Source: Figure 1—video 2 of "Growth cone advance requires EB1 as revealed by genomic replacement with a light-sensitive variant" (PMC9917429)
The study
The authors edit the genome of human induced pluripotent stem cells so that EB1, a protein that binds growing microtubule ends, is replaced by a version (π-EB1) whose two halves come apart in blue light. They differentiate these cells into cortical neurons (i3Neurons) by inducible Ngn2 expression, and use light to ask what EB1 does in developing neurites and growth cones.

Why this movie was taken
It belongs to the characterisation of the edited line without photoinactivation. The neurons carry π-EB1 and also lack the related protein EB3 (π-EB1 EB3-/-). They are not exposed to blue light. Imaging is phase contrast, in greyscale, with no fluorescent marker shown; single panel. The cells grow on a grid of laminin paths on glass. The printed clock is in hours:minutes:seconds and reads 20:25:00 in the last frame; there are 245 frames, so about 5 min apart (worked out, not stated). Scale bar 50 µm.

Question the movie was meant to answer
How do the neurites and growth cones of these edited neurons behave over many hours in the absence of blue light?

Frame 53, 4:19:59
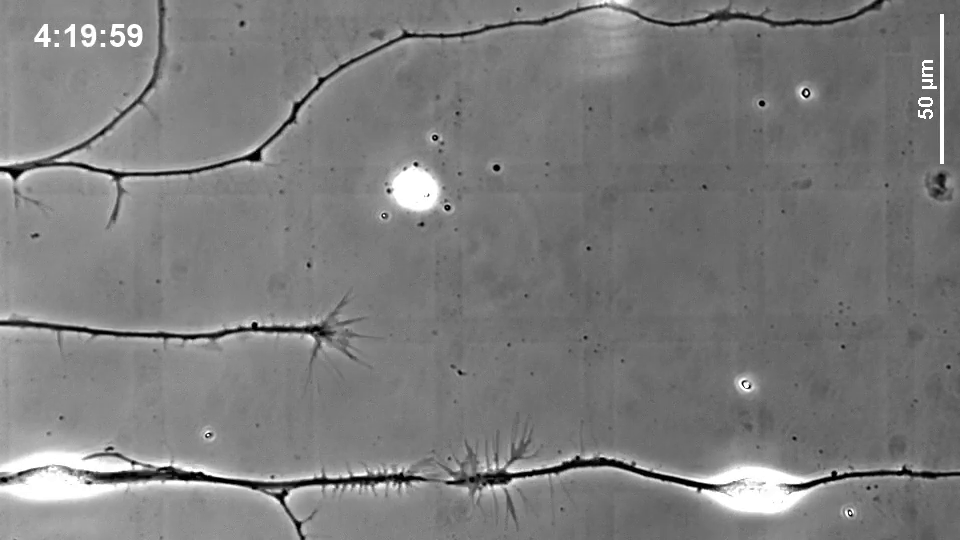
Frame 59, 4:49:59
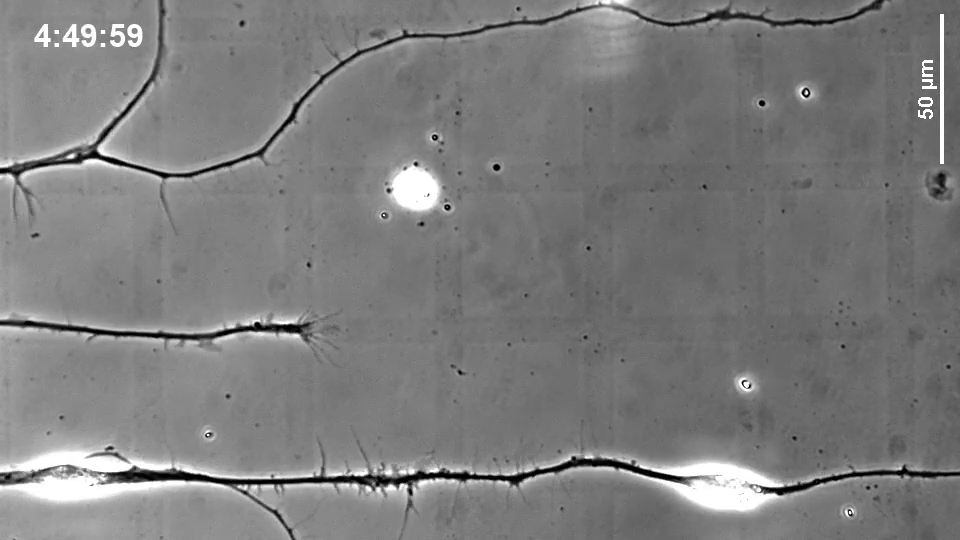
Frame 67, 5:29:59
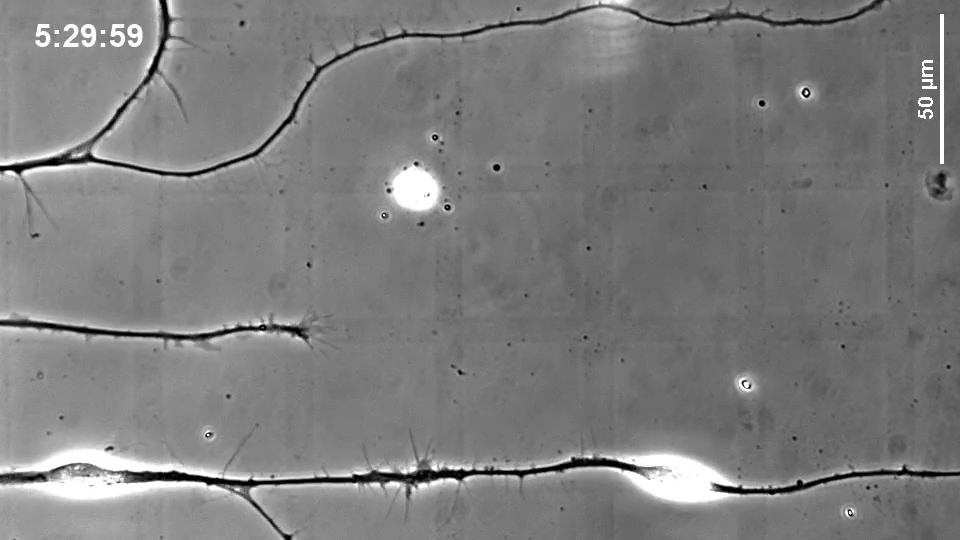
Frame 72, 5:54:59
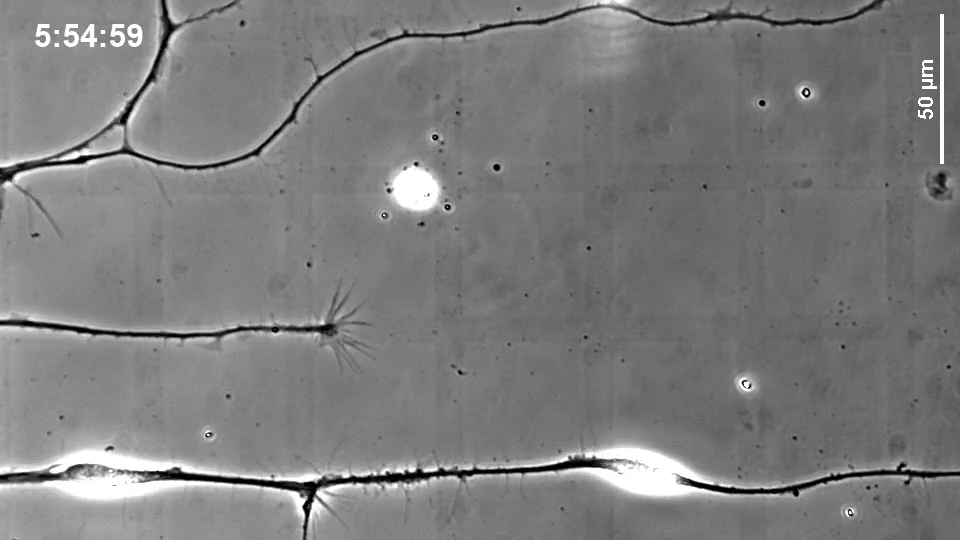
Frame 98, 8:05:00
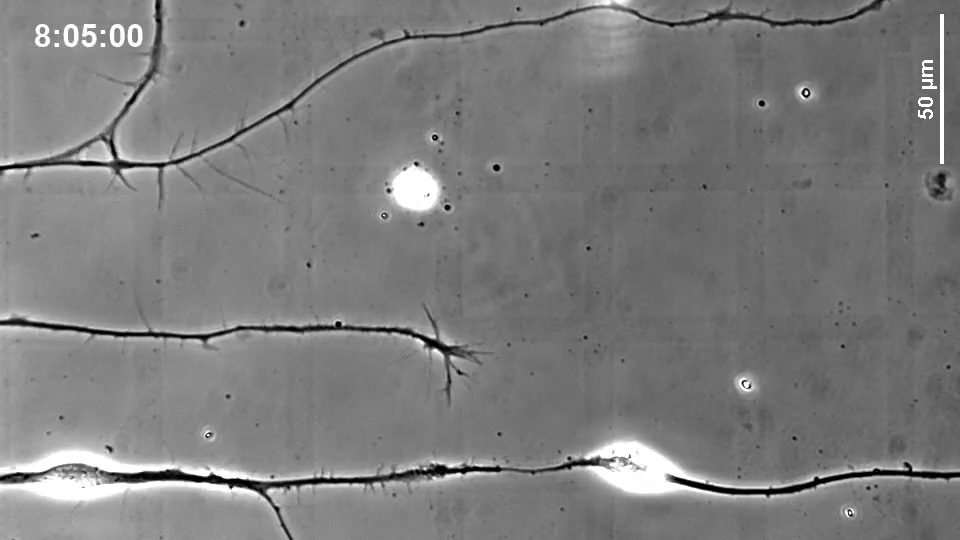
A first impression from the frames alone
A bead on the opposite neurite appears to reverse direction before the cell body does. Seen in the close-ups: while a hook-like mark farther out stays fixed, a dark bead nearer the cell body shifts roughly 15 µm in the direction of soma travel between about 4:00 and 6:00. It then appears progressively farther out by 6:55, 7:30 and 8:05. The soma reaches its turning point near 7:00 and only clearly backs off from about 7:25. Inference: flow or transport in the future leading neurite may switch first, making it an early sign of the coming polarity reversal. The frames shown are widely spaced, so this may be several different beads.

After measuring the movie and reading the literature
One neurite bead turned before its cell body
In one neuron, a small round particle on a process was dragged behind the moving cell body, left behind, and then moved outward about half an hour before the cell body reversed; but two other marks on neighbouring processes also moved outward with no cell-body reversal in view, so it is not shown to be an early sign of the reversal.

The early-sign reading rests on one bead, one neuron and one reversal, and its specificity test came out against it: the two other riding marks followed here, on neighbouring neurites, also moved outward with no soma reversal in view (2 of 2). Their cell bodies are off frame.

The observation itself holds. Strips follow one round particle about 3 µm across that shifts around the neurite, a disc at the edge and a bright-centred ring when on top. It moves 17 µm inward by frame 65, waits near x=797, and turns outward at frame 81 (80.5-81.5; 78.5 with a longer window). The soma centroid is flat over frames 76-87 and moves back from 87.5 (86-89.5), so the bead leads by about 30-45 minutes. By the soma's right edge the intervals just touch. Drift is 0.25 px or less.

The inward leg looks like towing: marks within about 15 µm of the retreating soma follow it, those farther do not, and the bead stops when its gap reaches 17 µm while the soma still runs. So its stop is not a forecast.

The outward leg is separate. On the middle neurite a look-alike particle starts on bare substrate, is picked up at about frame 18, is carried inward, turns outward, and pauses and restarts, at up to 5.4 px/frame against 6.4 for the main bead. A rider that changes direction is ordinary. By inference, the main bead is debris stuck outside.

One result favours the reader. Without the bead, marks on the right neurite average -0.07 px/frame over frames 60-75 and +1.12 over 76-87, while two control neurites average zero; the measure recovers an injected 2 px/frame shift. But the drift is uneven, smaller with two-frame steps, and begins only as the soma stops. By eye 4 of 9 marks, the bead included, go outward before the soma, one goes after, and four never move.

Seen: the order of events in this neuron. Untested: what carries the marks, and whether it helps bring the soma back. Coincidence (about 45%) and movement released by the soma's stop (about 35%) are both likelier than a causal early switch (about 20%). No second reversal, cytoskeletal label or unedited-neuron phase movie was available.

The source passages found call this movie normal dynamics. Slow forward movement of neurite material and axon-bound beads is known (PMC5544698); the idea that flow precedes axon choice is too (PMC4805541). Only the timing against one soma reversal is left as new. A test: sparse surface beads with nucleus and centrosome labels in many reversing neurons.

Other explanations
On the link between bead and soma (exclusive):
A. Coincidence, about 45%. Beads ride outward in bursts anyway: the middle bead starts at about f38, 66, 89 and 123, roughly every 28 frames (my reading of), so a start inside a 12-frame soma stall is expected by chance perhaps 40% of the time. 2 of 2 other riders moved outward without a reversal in view. Against: other marks on the right neurite drift outward in the same window while control neurites do not.
B. Outward movement released by the soma stopping, not driving its return, about 35%. For: drift starts with the stall. Against: 1 event, uneven drift, 4 of 9 marks static.
C. True early polarity switch that helps drive the reversal, about 20%. For: order and 4 of 9 marks. Against: 1 event, drift begins only once the soma has stopped, drift is weak (0.2-0.4 px/frame) in some blocks, and the bead's earlier stop is explained by towing.

On mechanism or artefact:
D. Different beads mistaken for one, under 5%: continuous in strips, though scores are weak in several frames around the turn.
E. Stage drift, display or soma halo, under 3%: drift 0.25 px or less, fixed marks stay fixed, soma still at onset.
F. Carried by a growth-cone-like actin wave, about 10%: a filopodium-like protrusion appears near x=925 at f73-74, but no such structure is seen under the bead and width near x=840 changes only from 4.7 to 5.3 px; published waves run at 2-3 µm/min (PMC4805541) against 0.43 here.
G. Bulk forward translocation of the shaft, about 10%: speed fits the 1-100 µm/h range (PMC5544698), but marks are not coherent. Static marks may be stuck to substrate, so this is not excluded.

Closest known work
Nearest: PMC5544698 (opened by passages): phase-dense material, docked mitochondria and microtubules move slowly forward along elongating neurites, and it cites earlier movement of beads bound to axons. Same: slow outward movement of marks (0.43 µm/min, about 26 µm/h, in the fast phase here). What is left as new: the timing relative to one soma reversal, and the inward tow.

PMC4805541 (opened by passages): anterograde actin waves at 2-3 µm/min widen neurites and deliver cargo; cites Bradke and Dotti 1997 for bulk cytoplasmic flow preceding axon specification. Same idea that outward flow precedes a polarity choice; differs in speed, structure and lack of a reversing soma.

PMC10695954 (opened by passages): in migrating interneurons the centrosome selects a new leading process, including polarity reversals. Differs: internal organelle, not surface marks.

PMC7490296 (opened by passages): review in which leading-process tension helps move the soma; background only.

PMC5372798, PMC5741660, PMC13538037 and PMC11142150: search results only, not opened.

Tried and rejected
Automatic Viterbi tracking of the bead jumped to the fixed hook, so its onset (f94) was discarded. The left-neurite width measure was mis-set and returned zeros, so a change in the other process was not tested. Different beads and stage drift rejected. The reading that the f65 stop anticipates the soma's turn was rejected by the towing profile.

Against my own reading: outward drift of the marks is uneven between blocks (0.16 to 1.78 px/frame over f76-99), smaller with two-frame steps, and its start is not sharp in single frames (f77, 82 and 88 are negative). The right neurite is noisier than the controls. A late block (f108) reads +2.13 from 60 windows near the returning soma. During f90-110, with the soma moving outward, marks near it had a median near 0, so there is no matching push on the outward leg. The permutation p of 0.0004 ignores correlation between frames and is not relied on. Threshold, window, exclusion and step choices do not change the sign for f76-88. The upper-shaft mark was seen in a check but left out of my first submission.

